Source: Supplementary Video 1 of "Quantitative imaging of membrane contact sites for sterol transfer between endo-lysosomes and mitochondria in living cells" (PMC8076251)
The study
The authors use live-cell fluorescence imaging and image analysis to study the spatial relationship between late endosomes/lysosomes (endo-lysosomes) and mitochondria in human skin fibroblasts. Their interest is in how cholesterol travels between organelles and in NPC2, a small sterol-binding protein found inside endo-lysosomes.

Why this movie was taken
It is one of several small cropped regions from time-lapse recordings made to follow both organelles over time. The cells are fibroblasts from a patient lacking functional NPC2, given 100 nM fluorescent NPC2 protein (Alexa546-NPC2) for 72 h. Red is Alexa546-NPC2, which marks the endo-lysosomes containing it; green is MitoTracker Green, which marks mitochondria. It is a single two-colour overlay panel from a spinning disk confocal microscope, with cells kept at 37 °C. Images were taken every 1 s for 3 min in the original recording; this file has 80 frames, and which part of the recording they cover is not stated. No clock or scale bar is visible in the frames.

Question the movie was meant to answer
How do endo-lysosomes and mitochondria move and change, if at all, relative to each other over time?

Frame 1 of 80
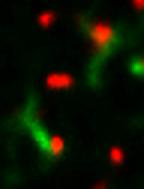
These fibroblasts lack working NPC2, so cholesterol freed from LDL inside their endo-lysosomes cannot be handed efficiently to NPC1 for export and builds up in the lumen. From other work, added NPC2 is endocytosed, reaches these organelles and restores cholesterol efflux; after 72 h the Alexa546-NPC2 here sits in discrete, bright compartments, as expected for protein delivered to endo-lysosomes. Exported sterol can pass to other membranes by vesicles or at contact sites, and mitochondria are one possible recipient. Both organelles also travel on microtubules, driven by kinesin and dynein, and contacts may tether them or influence mitochondrial fission. The recording asks whether their encounters last and whether either organelle changes as a result.

At the start, the endo-lysosomes are in mixed states. One abuts the end of a short, rod-like mitochondrion, and a larger one overlaps a fainter, bent mitochondrion near its upper part. Others lie apart from any mitochondrion in focus, including an elongated one between the two, which could be a single stretched organelle or two vesicles side by side. Proximity at this resolution cannot prove membrane contact, since tethers span only tens of nanometres; shared movement over time would be stronger evidence.

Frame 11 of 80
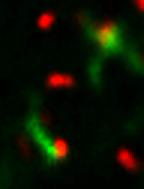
The endo-lysosome at the end of the rod-like mitochondrion behaves like a partner rather than a passer-by: it stays at that tip in every frame while both shift slightly in the same direction, a shift not shared by a solitary endo-lysosome that lies away from any visible mitochondrion. That strengthens the case for a tether over drift of the whole cytoplasm, although a shared microtubule or local flow could also keep them together. The other end of this mitochondrion is visited more briefly: for about five seconds NPC2 bodies appear on both sides of it, one momentarily drawn out toward the central endo-lysosome, after which only a dim body remains beside the shaft. They are probably small vesicles moving past, in and out of focus.

The upper mitochondrion gains a second arm within the first few frames, running toward the bright mitochondrial spot seen earlier beside it. The tubule may have extended or fused with that neighbour, or simply moved into focus. The larger endo-lysosome remains by the branch point, increasingly overlapped by mitochondrial signal, with no split in the mitochondrion there.

The endo-lysosome away from mitochondria, lower in the field, dims and thins, then brightens farther out, through motors, reshaping or focus. The elongated central one shortens, stretches and becomes two-lobed, so one deformable organelle or two close vesicles both remain possible.

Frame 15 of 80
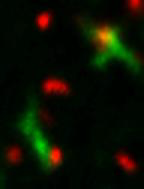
The lower mitochondrion and its endo-lysosome stay together, but their contact is not a fixed, end-on attachment. The mitochondrial tip first slides under the endo-lysosome, then swings past it, leaving the vesicle beside the shaft. A narrow dark gap opens briefly before they abut again. A loose or mobile tether could allow this, but so could two independent organelles jostling in a crowded cytoplasm. The mitochondrion's upper part broadens and a slight waist appears by the end, away from this endo-lysosome. It has not divided, and bending or tilt could explain the waist.

The upper mitochondrion shortens its lower arm and swings it outward, while the other arm becomes more distinct, showing how quickly these tubules are remodelled or repositioned. Its endo-lysosome remains near the junction, so this pairing persists through the change in shape.

The central endo-lysosome nearly resolves into two lobes, then becomes a compact, curved body again. That looks like incomplete separation, though two vesicles travelling together remain possible.

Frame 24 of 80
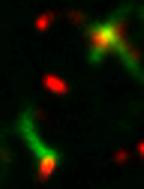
The lower endo-lysosome swings around the mitochondrial tip without leaving it. It starts beside the shaft, crosses over the tip within a few frames, trailing a brief tapered tail that suggests pulling, and then stays as a cap beyond the end. The tip bends and broadens where they meet. Repeated return to this end favours a mobile tether, though chance confinement remains possible. The earlier waist has smoothed out without division, so it was probably bending or tilt.

The upper mitochondrion shows a further arm, by extension or entry into focus, while its endo-lysosome stays at the junction. A second endo-lysosome appears to stretch in from outside the branches and reach the junction's far side, with NPC2 signal then spread along the adjacent arm, as if following a shared track.

The central endo-lysosome again becomes two-lobed, then compacts, weakening the case for imminent separation. The lower lone one rounds up, then dims as a brighter NPC2 body appears farther out; fission and a new arrival both fit.

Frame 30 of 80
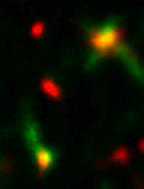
The lower endo-lysosome gives up its position as a cap and settles onto the mitochondrial tip: over a few seconds its NPC2 signal comes to overlap the mitochondrial signal almost completely, with the tip spreading around its side. The tip may be curling around the vesicle, or one may lie above the other. An NPC2 extension beside it appears only once, so a brief tubule and a passing vesicle are both possible. The mitochondrion's far end fades, probably tilting out of focus, and no division occurs.

At the upper junction, the two endo-lysosomes are still separable on either side of the mitochondrion until the last second, when their signals join across it. This could be docking or the start of fusion, but overlap in projection would look the same.

The central endo-lysosome stretches into two lobes joined by a thin bridge, recoils within about two seconds, then rotates as one rod. This repeated recovery suggests linked lobes, either one deformable organelle or two tethered vesicles.

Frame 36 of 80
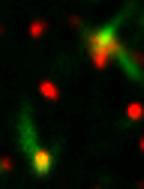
The endo-lysosomes at the upper junction reshape around the mitochondrion rather than leave it. Within one second of their signals joining, NPC2 signal reaches out below the junction, and it remains as a tapered lobe while other NPC2 patches stay on both sides of the mitochondrion. This argues against complete fusion into one compact organelle and favours clustering, or a stretched vesicle pulled by motors while anchored at the junction. Meanwhile the lower mitochondrial arm disappears by retraction or loss of focus, and the opposite arm lengthens. The timing does not show that the endo-lysosome caused either change.

The lower endo-lysosome briefly slips back toward a cap position, then overlaps the tip again, with mitochondrial signal now reaching past it. Their partnership therefore remains mobile, and the mitochondrion does not divide.

The central endo-lysosome rotates and compacts without splitting. The lone dim one gives way to streaks near the field's edge, then a bright round body farther up, consistent with fast transport or a new arrival.

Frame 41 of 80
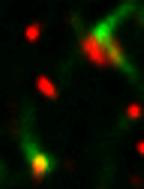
The endo-lysosomes at the upper junction sort into two populations, which supports clustering over complete fusion. The tapered lobe rounds up and almost pinches off, rejoins the larger NPC2 body a frame later, and by the end that body lies as an elongated organelle alongside the mitochondrion. A weaker NPC2 signal meanwhile spreads along the adjacent mitochondrial arm, then shortens toward the junction, consistent with a vesicle or tubule travelling along it. The junction itself loses most of its NPC2 overlap but stays intact, so the earlier overlap was at least partly endo-lysosomes lying across it, and their contact has shifted rather than ended.

The lower pair stays together: the mitochondrial tip moves from beyond the endo-lysosome to its side, while a faint NPC2 tail briefly extends outward, possibly a motor-pulled tubule or a passing vesicle. Neither mitochondrion visibly divides.

The lone round endo-lysosome jumps about one radius, then eases back over several frames, as if elastically held or briefly pulled by motors. The central one only elongates slightly.

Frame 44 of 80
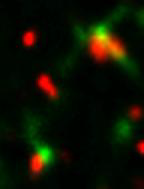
The endo-lysosomes at the upper junction join and part again within about three seconds while staying on the mitochondrion. The larger NPC2 body bends beneath the junction and meets the one on the adjacent arm, forming a cup, then two lobes reappear. The cluster's NPC2 signal rises by about a quarter in the second that they reappear, so material also moved into focus or arrived; clustering or brief docking fits, but shape alone cannot exclude a deformable bridge. The mitochondrial signal at the junction gathers into a compact bulb as the outer arm dims, through constriction or tilt.

At the lower pair, the mitochondrial tip slips off the endo-lysosome within a second, then rounds up beside it. Such quick, reversible overlap argues against lasting envelopment by the tip, while their continued abutment still fits a mobile tether.

The central endo-lysosome now gains a possible mitochondrial neighbour. A faint strand, probably a tubule lying mostly out of focus, runs from the upper junction past it, and mitochondrial signal overlaps its outer end at frame 43. It swings and becomes two-lobed again without splitting. On the cell region's far side, another mitochondrial profile rounds up beside an endo-lysosome that dims; movement into focus is likely.

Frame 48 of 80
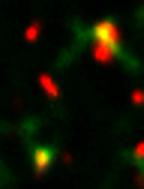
The NPC2 bodies at the upper junction rearrange without leaving the mitochondrion. The larger one rides up onto the mitochondrial bulb as NPC2 on the adjacent arm fades; they form one oval mass, then two lobes reappear, one over the bulb and one hanging below. Neither lobe can be followed through the merged mass, so clustered vesicles sliding past each other and a vesicle that fuses and splits again fit equally well. The mitochondrion's outer arm first brightens, then shortens to a stub and disappears within about four frames while the bulb remains. Retraction into the bulb would explain this better than fission, but a side arm becomes distinct on the bulb's opposite flank over the same seconds, so the branch may also be tilting.

The lower mitochondrial tip moves back over its endo-lysosome until they overlap almost completely, then begins to shift aside, so this is another cycle of their mobile association.

At the far side, the upper endo-lysosome brightens and moves away as the nearby mitochondrial profile fades, making that encounter brief. Its neighbour stretches inward, recoils and ends beside mitochondrial signal, which may be the same mitochondrion or another.

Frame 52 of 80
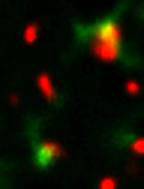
The lower pair makes its most abrupt rearrangement yet. For about three seconds the endo-lysosome overlaps the mitochondrial tip with NPC2 trailing beyond it; then, within one second, NPC2 lies on the opposite flank and the tip protrudes past it. A pivoting tether could do this. However, the dim NPC2 body nearby is no longer separate at the same moment, so it may have merged with the partner or taken its place, and continuity of this pairing is less certain.

At the upper junction, the upper endo-lysosome shifts to the bulb's side and back, while the lower one spreads and dims, then brightens as the two form a continuous mass, again compatible with clustering. The outer mitochondrial arm reappears from the bulb within two to three frames, which weakens the case for retraction: tilt in and out of focus fits at least as well.

The central endo-lysosome keeps its outer end against a faint, mostly out-of-focus mitochondrial profile throughout these seconds, so its isolation from mitochondria is only apparent.

At the far side, one endo-lysosome stays against a mitochondrial tip as the tip changes sides. A bright endo-lysosome also arrives at the field's lower edge, away from visible mitochondria.

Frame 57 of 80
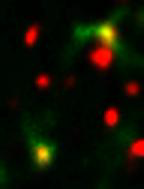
The central endo-lysosome finally comes apart: it swings round at frame 55 with a dimmer outer lobe, and one second later a compact NPC2 body and a faint one lie well separated, still apart a second after that. Together they show only about half the NPC2 signal of the body at frame 52, so the faint piece has probably moved largely out of focus rather than being small. Fission is plausible, though two tethered vesicles letting go would look the same. A faint mitochondrial profile abuts the outer end through frame 54 and no longer does at 55, just before they part. In other cells, most tethers between lysosomes end in untethering rather than fusion, and a mitochondrial Fis1 complex can drive it (PMC9437119). A similar role here is only a guess, since one coincidence in time cannot show cause.

The endo-lysosome that entered at the lower edge creeps inward, then jumps more than two body lengths in one second. This burst fits motor transport along a microtubule, whereas the mitochondrion-associated endo-lysosomes mostly shuffle locally.

At the upper junction, the larger endo-lysosome pulls away from the bulb while another NPC2 body stays on it, further favouring clustering. The lower endo-lysosome returns onto the mitochondrial tip within a second and stays, so that pairing probably survived. Neither mitochondrion visibly divides.

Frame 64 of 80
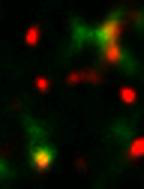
The larger endo-lysosome at the upper junction now divides or unpacks. It elongates into the NPC2 body on the mitochondrial bulb, spreads sideways, draws out a tail over about two seconds, and then leaves a smaller body against the mitochondrion while a dimmer one moves off. The leaver rounds up, then becomes a faint, drawn-out streak. Motor pulling against a part held at the mitochondrial branch point would explain this, but two clustered vesicles parting remains equally possible. The NPC2 on the bulb spreads toward the outer mitochondrial arm. The bulb's side arm becomes a bead on a barely visible neck for one second, at frame 60, and is continuous again in the next, so this is not a lasting division.

The fast endo-lysosome probably runs through the cluster without stopping. It vanishes as the cluster elongates toward it and the cluster's NPC2 signal rises by about a sixth for one second; the signal then falls back as an NPC2 body appears briefly at the field's upper edge. Its identity with that body is unproven.

The central pieces stay apart until frame 61, supporting real separation. The faint one then goes unseen for two seconds as the tail from the junction reaches its neighbourhood, so it may have left focus or joined that body. The lower endo-lysosome overlaps its mitochondrial tip throughout, one of this pair's steadier spells.

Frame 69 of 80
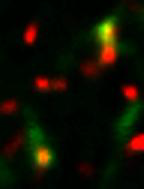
A vesicle docks at the central endo-lysosome. The faint streak resolves within a second into two dim NPC2 bodies: one drifts inward and abuts the central body about 13 frames after its fragment parted, while the other returns to the junction's lower endo-lysosome. The incoming body may be the original fragment, but that fragment was out of sight before the streak formed, so a piece of the body that left the junction fits as well. Both movements favour vesicles that part and dock repeatedly, perhaps on shared tracks, though a thin unseen membrane link is possible. Neither shows fusion.

At the upper junction, the mitochondrion's side arm disappears within about a second as the bulb broadens toward it, and the outer arm shortens to a stub over the same few seconds, with the endo-lysosome stretched beside it. Both changes fit retraction into the bulb, although tilt remains possible.

The lower endo-lysosome keeps its mitochondrial tip, while new NPC2 bodies arrive beside the shaft. On the far side, a mitochondrial rod sharpens between two endo-lysosomes, probably moving into focus; contact is untested.

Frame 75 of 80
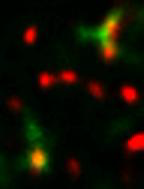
The central endo-lysosomes dock and part again within seconds. The newly docked vesicle and its partner form one broad mass for a frame, then separate. The vesicle next links with the dim one arriving from the upper junction, making a curved chain that resolves into distinct bodies. The NPC2 signal of this group rises by about half in the second of docking, and both vesicle and partner are brighter afterwards. Passing NPC2 from one to the other would dim the donor and leave the total unchanged, so a move back into focus explains the brightening better than a "kiss-and-run" exchange, although such exchange is known between endo-lysosomes in other work and is not excluded. The dim vesicle's return to the junction was evidently only transient.

At that junction, the mitochondrion regains a side arm within a second and its outer arm over the next few, as the bulb opens into a Y. Such quick recovery weakens my preference for retraction and favours folding or tilt. NPC2 stretches along the outer arm, and both endo-lysosomes stay attached in projection.

The far-side mitochondrial rod fades while its neighbouring endo-lysosomes stay put, giving no sign of coupled movement. The lower pair remains overlapped, without mitochondrial division.

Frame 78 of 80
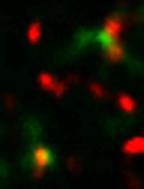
The central endo-lysosomes re-dock. The middle vesicle of the chain stays apart for a frame, dims as a faint bridge to its neighbour reappears, and then within a second gives way to a dim NPC2 body pressed against that neighbour, with a weak trail toward its old position. A rapid step along a shared track or recoil of a thin link would explain this. Its dimming before the jump suggests it also left focus, so NPC2 transfer cannot be inferred.

At the upper junction, the stretched endo-lysosome rounds up beside the bulb as mitochondrial signal in the outer arm fades, while the side arm lengthens and bends. The other endo-lysosome there dims but stays put, so both associations outlast another change in mitochondrial shape.

The lower pair stays together, its endo-lysosome still overlapping the mitochondrial tip, with NPC2 trailing past it and mitochondrial signal shifting to one flank. Neither mitochondrion visibly divides.

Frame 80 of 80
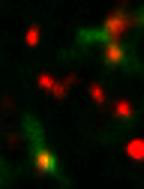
The endo-lysosomes at the upper junction stay close as the mitochondrion reshapes once more. Its bright bulb stretches toward the lower endo-lysosome, which compacts and brightens, then gives way to a uniform, straight side arm ending near the gap between the two NPC2 bodies. The upper body dims and spreads, so tilt probably contributes, and any attachment is now harder to see.

On the far side, the upper endo-lysosome widens and a faint NPC2 link reaches its dimmer neighbour for one frame. Both are then compact and separate, the neighbour brighter. Brief docking with content exchange is possible, but focus change fits too. The central pair stays docked.

The lower endo-lysosome loses its tail and shifts slightly with its mitochondrial tip, keeping that signal along one flank. Over the movie, these long-lived, shifting associations favour mobile tethers, although membrane contact is unproven. Neither mitochondrion clearly divides, and cholesterol transfer is not visible here.

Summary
In these NPC2-deficient fibroblasts, endocytosed Alexa546-NPC2 reports the endo-lysosomes where cholesterol accumulates and where, from other work, added NPC2 restores export (PMC10644255). Contact with mitochondria is one possible export route. Times below assume consecutive frames, about 1 s each.

The lower endo-lysosome started against a mitochondrial tip, moved beside the shaft (frames 11-15), capped the end (by 24) and overlapped the tip (30). It then slipped off and returned repeatedly, and was still overlapping at frame 80. A switch of vesicles near frame 52 cannot be excluded. At the upper mitochondrion, endo-lysosomes clustered near a junction from about frame 24, joining and parting while mitochondrial arms appeared and vanished. One NPC2 body left around frames 60-64; the authors describe the upper vesicle as appearing to split in two at the branch point.

Endo-lysosomes also interacted with each other: the central one separated at frame 56, and vesicles docked with it near 69 and 78. Another jumped rapidly between 56 and 57 and probably ran on through the upper cluster. Motors, tethers and cytoplasmic drift probably all contribute, but none was labelled.

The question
The movie answers this partly. Some endo-lysosomes remain close to mitochondria for most of the recording while sliding around them: the lower pair is together in frames 1, 30, 48, 64 and 80, and the upper junction keeps NPC2-containing neighbours throughout, though their identities change. Other encounters are brief, as on the far side around frames 44-48 and at the lower mitochondrion's other end in frames 2-6. Both organelles change shape, but no mitochondrion clearly divides: a neck in the upper side arm at frame 60 lasts one second, whereas the authors' companion movie of fission shows a gap lasting tens of seconds. No mitochondrial change can be attributed to an endo-lysosome. Mobile tethering fits best, yet one focal plane at this resolution cannot prove membrane contact, exclude crowding, or show cholesterol transfer.

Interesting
1. The central endo-lysosome parted at frame 56, just after a faint, mostly out-of-focus mitochondrial profile had lain against its outer end (frames 49-54). It could be fission or two tethered vesicles letting go. Elsewhere, mitochondrial Fis1 promotes untethering of lysosomes from each other (PMC9437119), so a mitochondrial trigger is conceivable, but this is one event. Separation is fairly certain; the identity of the vesicle that docked near 69 is not, and the brightening at docking is better explained by focus than by content exchange. Photoactivating NPC2 in one vesicle, with a membrane marker, fast z-stacks and Fis1 loss, would test this.

2. Long-lived associations sat at a mitochondrial tip and a junction. Such sites could concentrate tethers or ER contacts. Confidence is low, with two examples. A solitary endo-lysosome without a visible mitochondrion drifted about one and a half body widths in the first 45 frames, then hardly moved, so confinement does not require a mitochondrion in focus. Mapping many contacts against randomised positions, with ER and microtubule labels and tether knockdown, would test this.

3. NPC2 and MitoTracker signals overlapped strongly at the lower tip (frames 30, 48, 64). Probably one organelle lies over the other, since the overlap reversed around frames 42-45, but engulfed mitochondrial material is possible. An acid-sensitive mitophagy reporter or correlative electron microscopy could decide.

